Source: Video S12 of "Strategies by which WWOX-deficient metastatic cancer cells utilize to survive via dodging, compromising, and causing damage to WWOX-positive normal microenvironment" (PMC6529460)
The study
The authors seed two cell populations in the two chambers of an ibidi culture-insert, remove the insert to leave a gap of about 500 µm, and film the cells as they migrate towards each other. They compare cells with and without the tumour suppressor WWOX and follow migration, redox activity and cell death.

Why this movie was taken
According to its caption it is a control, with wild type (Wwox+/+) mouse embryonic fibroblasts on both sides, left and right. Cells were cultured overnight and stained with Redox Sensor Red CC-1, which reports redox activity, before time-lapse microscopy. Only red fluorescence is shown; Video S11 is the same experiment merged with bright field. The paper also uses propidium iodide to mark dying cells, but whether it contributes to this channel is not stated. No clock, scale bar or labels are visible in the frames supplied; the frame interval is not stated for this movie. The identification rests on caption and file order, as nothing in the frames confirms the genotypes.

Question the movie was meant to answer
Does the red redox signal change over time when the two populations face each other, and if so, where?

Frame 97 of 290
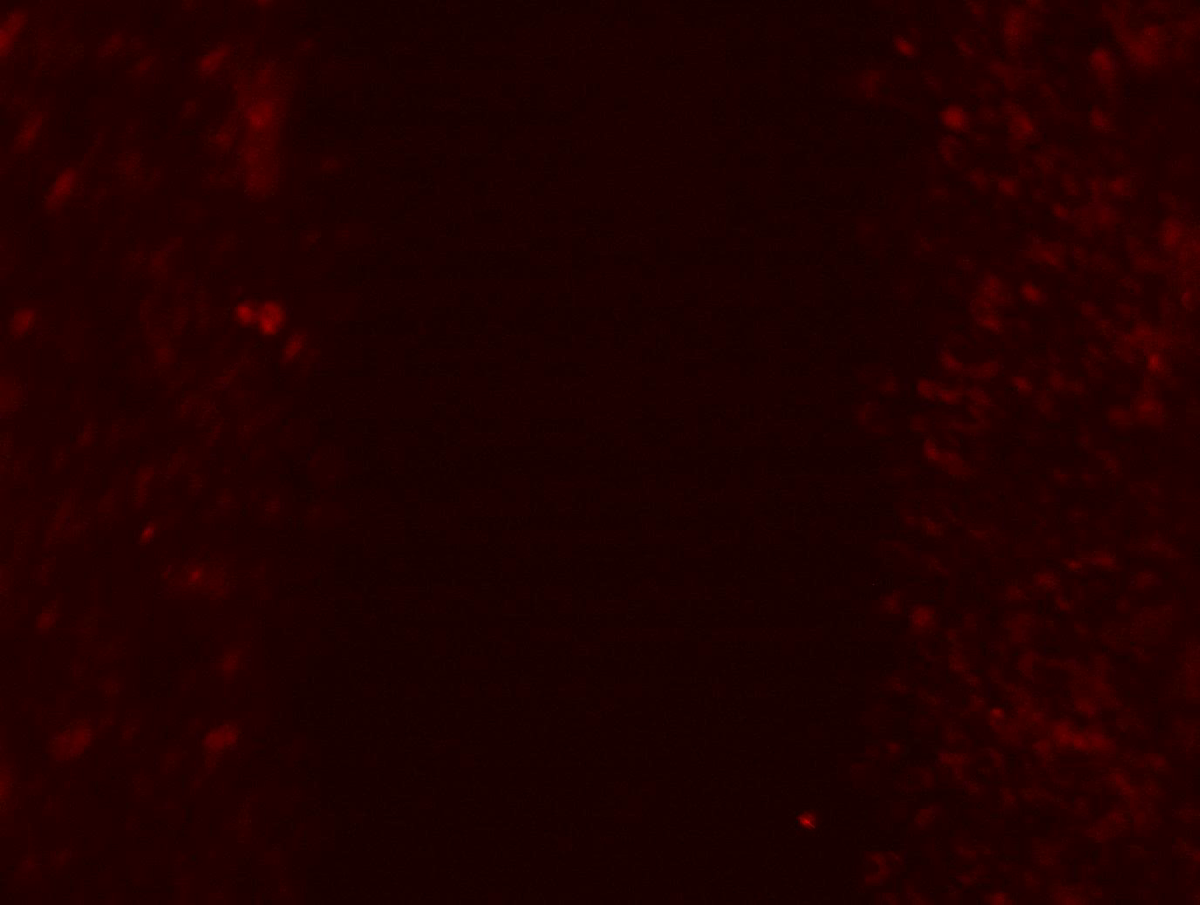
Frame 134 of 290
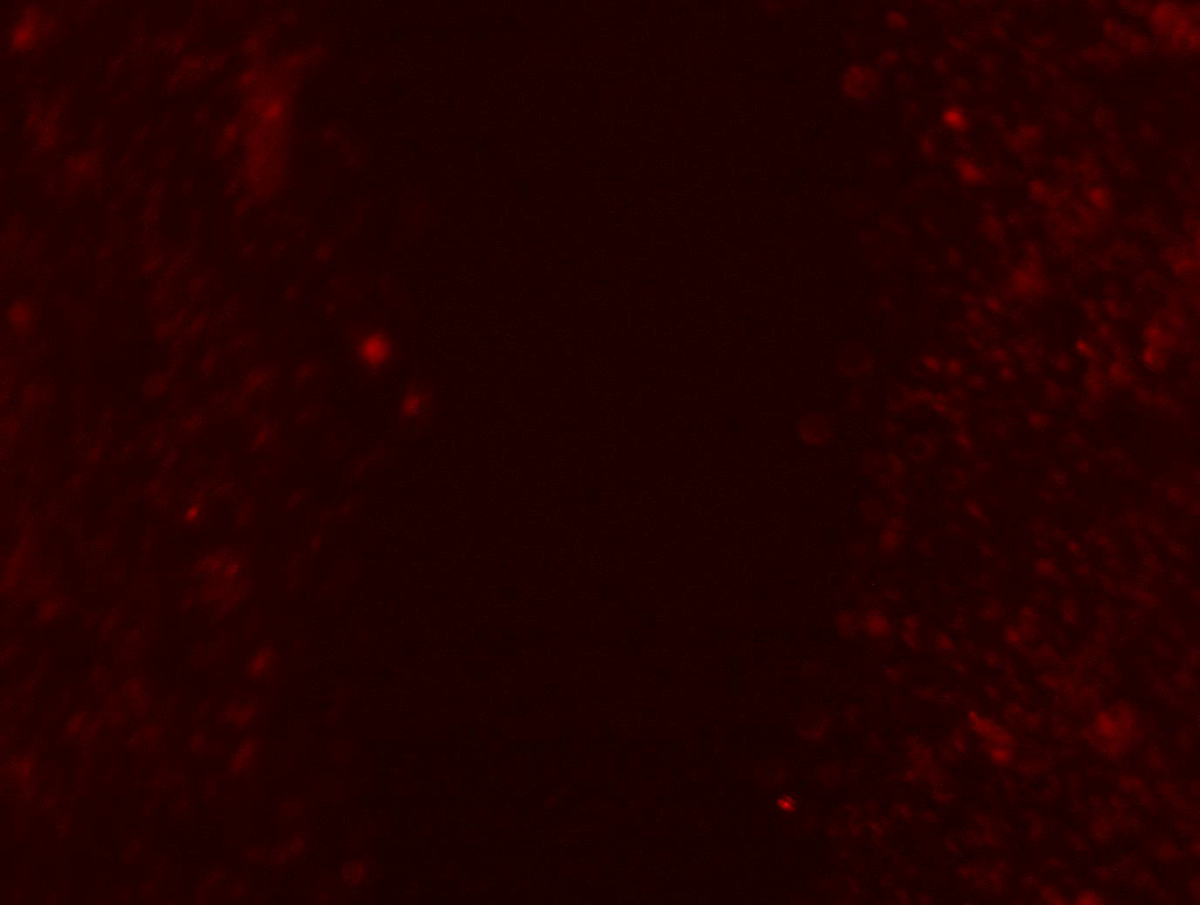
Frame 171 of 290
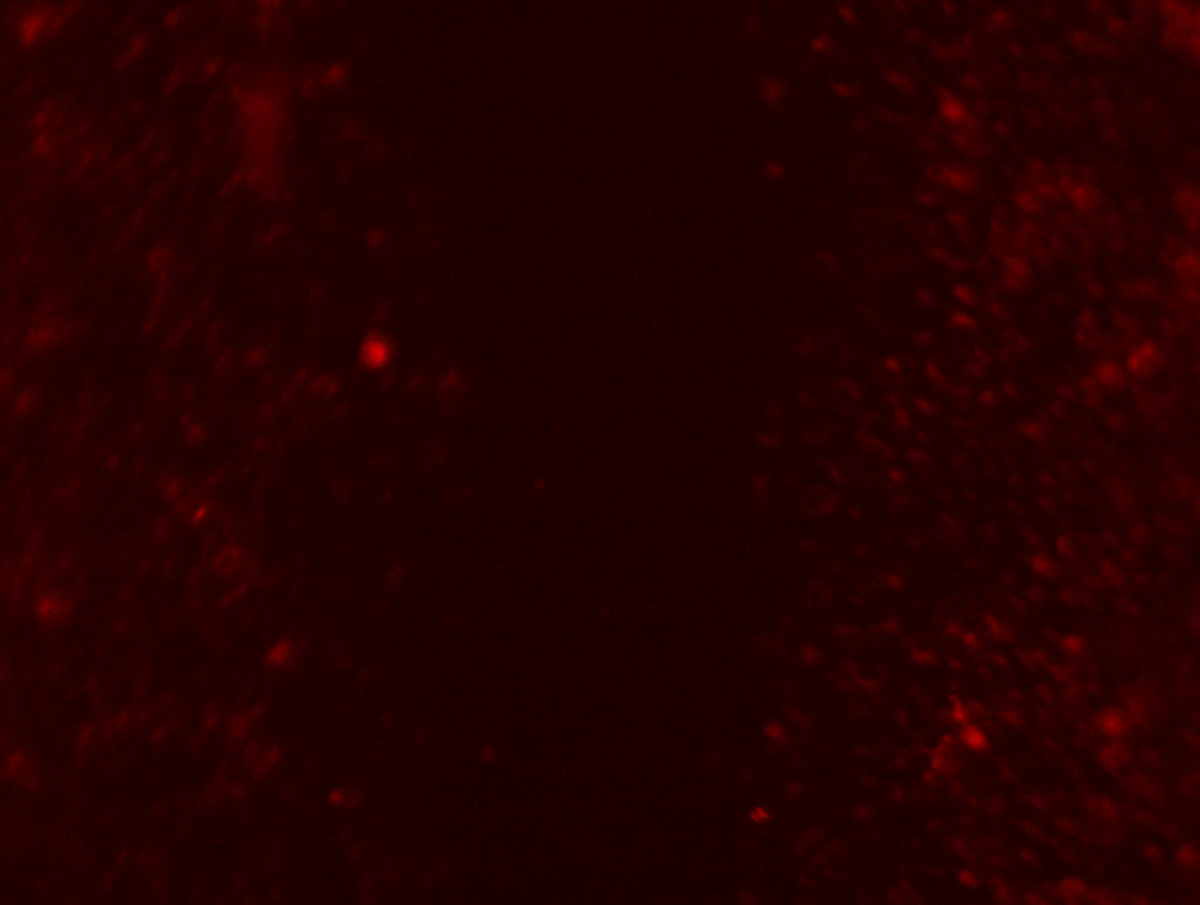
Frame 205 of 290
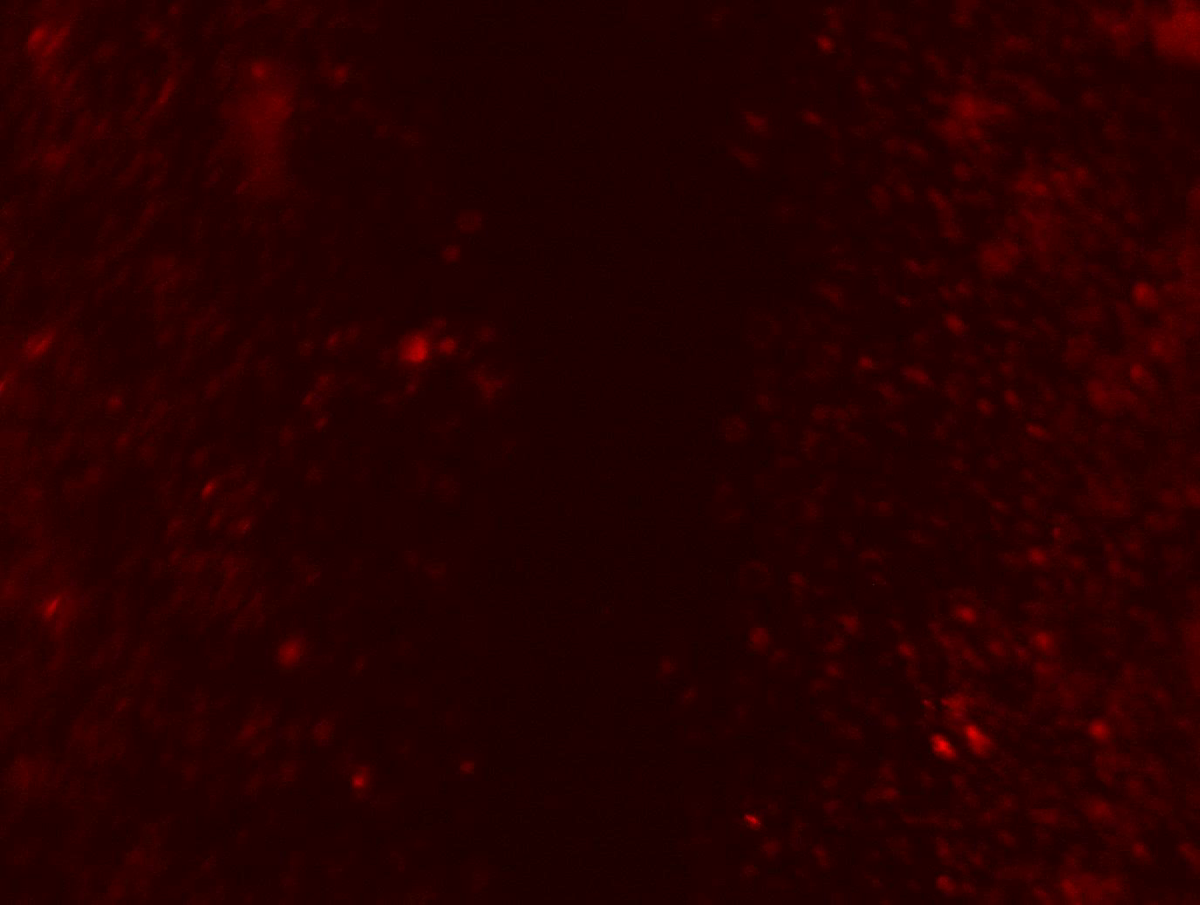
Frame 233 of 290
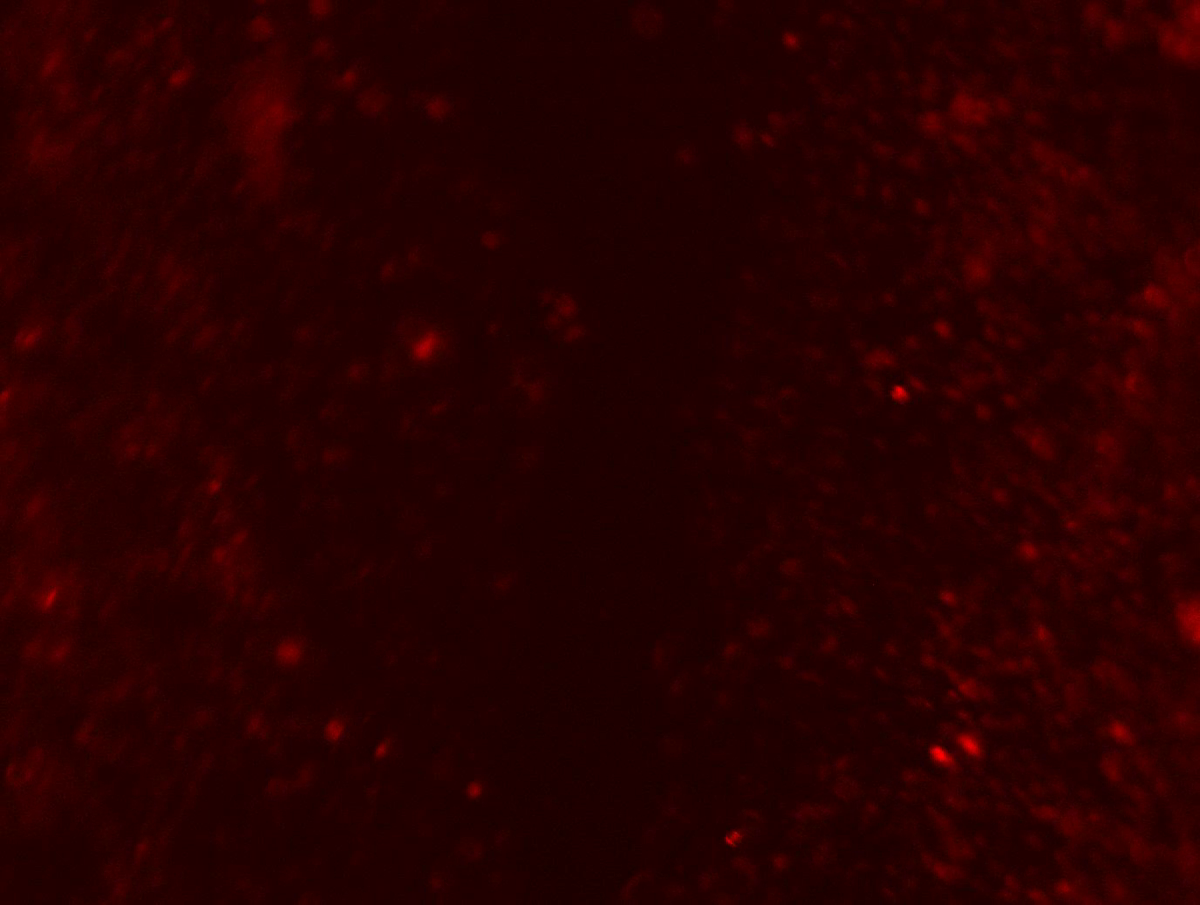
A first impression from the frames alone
A cell cleaves in several directions, appears to re-merge, then crawls, rounds without dividing, respreads and rounds again. The bright cell becomes a ring-like sphere (frame 83), a multi-lobed cluster (frame 91; the notes count three bodies, the close-up could hold four lobes) and one large plus one small body (frames 97-100). It is then an elongated crawling cell (108-124), a compact disc for many frames (133-194), flat again, and round at the end. Multipolar cleavage followed by failed cytokinesis is known in polyploid cells. Long survival with migration and two later roundings in one wild-type lineage is a rare continuous record. It also follows an earlier failed or blebbing event at the same front, though descent from a single abnormal lineage is inference.

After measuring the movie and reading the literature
A giant cell splits in three, then re-merges
In a control sheet of normal mouse fibroblasts, one outsized cell pinched into three, drew the three pieces back into one within about a dozen frames, crawled on, stayed round for about 40 frames without visibly dividing, flattened again, and was round once more when the film ended.

What could not be tested comes first. There is no DNA, spindle or membrane label, so ploidy, pole number, mitotic state and the difference between furrow regression and fusion are inferred. The frame interval is not stated, so durations are in frames. The whole sequence was followed in one cell.

The first reader worked from red fluorescence alone. The merged movie of the same field is frame-matched and resolves most doubts. A flat, red-retaining cell at the left front rounds up at frames 79-81 into a sphere much larger than its neighbours (ring radius 21 px; same-side median 11, 90th percentile 14). Between frames 87 and 88 it cleaves into three smooth, near-equal lobes, which hold until 95. At 96 two lobes become one body; the third runs into it by 99, partly behind a dividing neighbour, and from 100 one red sphere remains, flattens and crawls.

Two corrections: the apparent fourth lobe is a separate flat neighbour, and the grey balls at 97-102 are another cell's division. The flash at frame 100 is better read as concentration or focus than as a redox burst, since summed signal stays near 74-75 thousand while the peak doubles. That sum is weak evidence, because it later swings between 48 and 96 thousand with cell shape.

The track is unbroken to the end, with no step above 15 px. The cell is spherical from about 156 to 198, flat by 224 with no cleavage in the frames viewed, and spherical again at 290. I read this as failed multipolar cytokinesis, with slippage as a less certain account of the second rounding.

The counts limit the claim. Of six other large round cells inspected in this field, one cleaved and re-merged, perhaps incompletely, one cleaved and stayed apart, and four burst, fragmented or shrivelled. A red neighbour made four bodies that respread. In the knockout co-culture movie none of seven clearly re-merged, though at least three cleaved. So re-merger happens but is not the rule. A single abnormal lineage is not supported: the earlier event belongs to a different cell beside this one.

The paper's Fig. 6 plots only population intensity and apoptosis, and its text and supplement passages are silent. The nearest opened result, heated cancer cells, already links slippage, failed cytokinesis, fusion and multipolar division (PMC6721694); tripolar division of tetraploid MEFs is also known (PMC3208627), as is multipolar endomitosis in giant cancer cells (PMC9957731). What remains is a good single record of a known phenomenon in a control culture.

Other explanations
(1) Several neighbours misread as one: excluded for the three lobes by frames 87-88 in bright field; true for the fourth 'lobe' and the grey spheres at 97-102. For the main claim, 5%. (2) Third lobe did not rejoin and only two of three merged, its red hidden by the neighbour: possible, 15%; after frame 100 no separate bright red piece is seen. (3) Blebbing or abortive apoptosis: lobes are smooth, equal and furrowed and the cell crawls for about 190 more frames; dying cells fragment into granules (282-290). 5%. (4) Completed division then true fusion: not separable from furrow regression here; regression preferred because lobes never move apart (about 80:20). (5) Identity switch: no jump larger than half a cell; 5%. (6) Second rounding is stress or detachment, not mitosis: open, about 45%; other giants in this field round up for long and then burst or shrivel. (7) One abnormal lineage from the earlier event at the front: not supported; the neighbour with three bodies at 62-64 (two seeming to merge by 66) is a distinct cell beside the red giant from about frame 36.

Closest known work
Nearest: PMC6721694 (opened): heat-stressed cancer cells imaged live, with mitotic slippage, cytokinesis failure and cell fusion making polyploid cells that then divide in several directions. Same kind of events; differs in cell type, stress and quantification. PMC3208627 (opened): live imaging of tripolar division in tetraploid MEFs, multipolar in 38% of p53-/-; same cell type, tetraploidy drug-induced; re-merger not described in the passages read. PMC9957731 (opened): giant cancer cells with multipolar endomitosis, daughter nuclei re-fusing and membranes of inner cells dissolving; cancer organoids, labelled. PMC4891019, PMC2669054, PMC11090133: abstract openings only, on cytokinesis regression and acytokinetic division. Left as new: only one unbroken record of a three-lobe cleavage, re-merger, crawling and two later roundings in one nominally wild-type MEF without added stress beyond the culture and dye.

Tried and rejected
Splice or display artefact: none at the event. Flash at frame 100 as new redox signal: total roughly flat while peak doubles, so concentration/focus is preferred, with the caution that the total varies with shape (48.5k to 95.8k). Four-lobe reading: fourth is a neighbour. First round-cell detector gave no output; replaced by a radial-gradient detector that finds the known giant. Grey balls at frame 188 near x410,y250 looked tripolar but are a two-way division beside debris. The earlier thought that giants habitually re-merge was rejected by counts: 1 of 6 others in this field, 0 of 7 in S9. These cells were picked from detector hits every 6 or 12 frames, not an exhaustive or blind count. S9 large round cells cluster at 170-182 (6 of 43-46) and several cleave near 183-184; cause unknown, so S9 is a weak control. A red large round cell at the satellite's later position died at 282-290; its descent was not tracked.

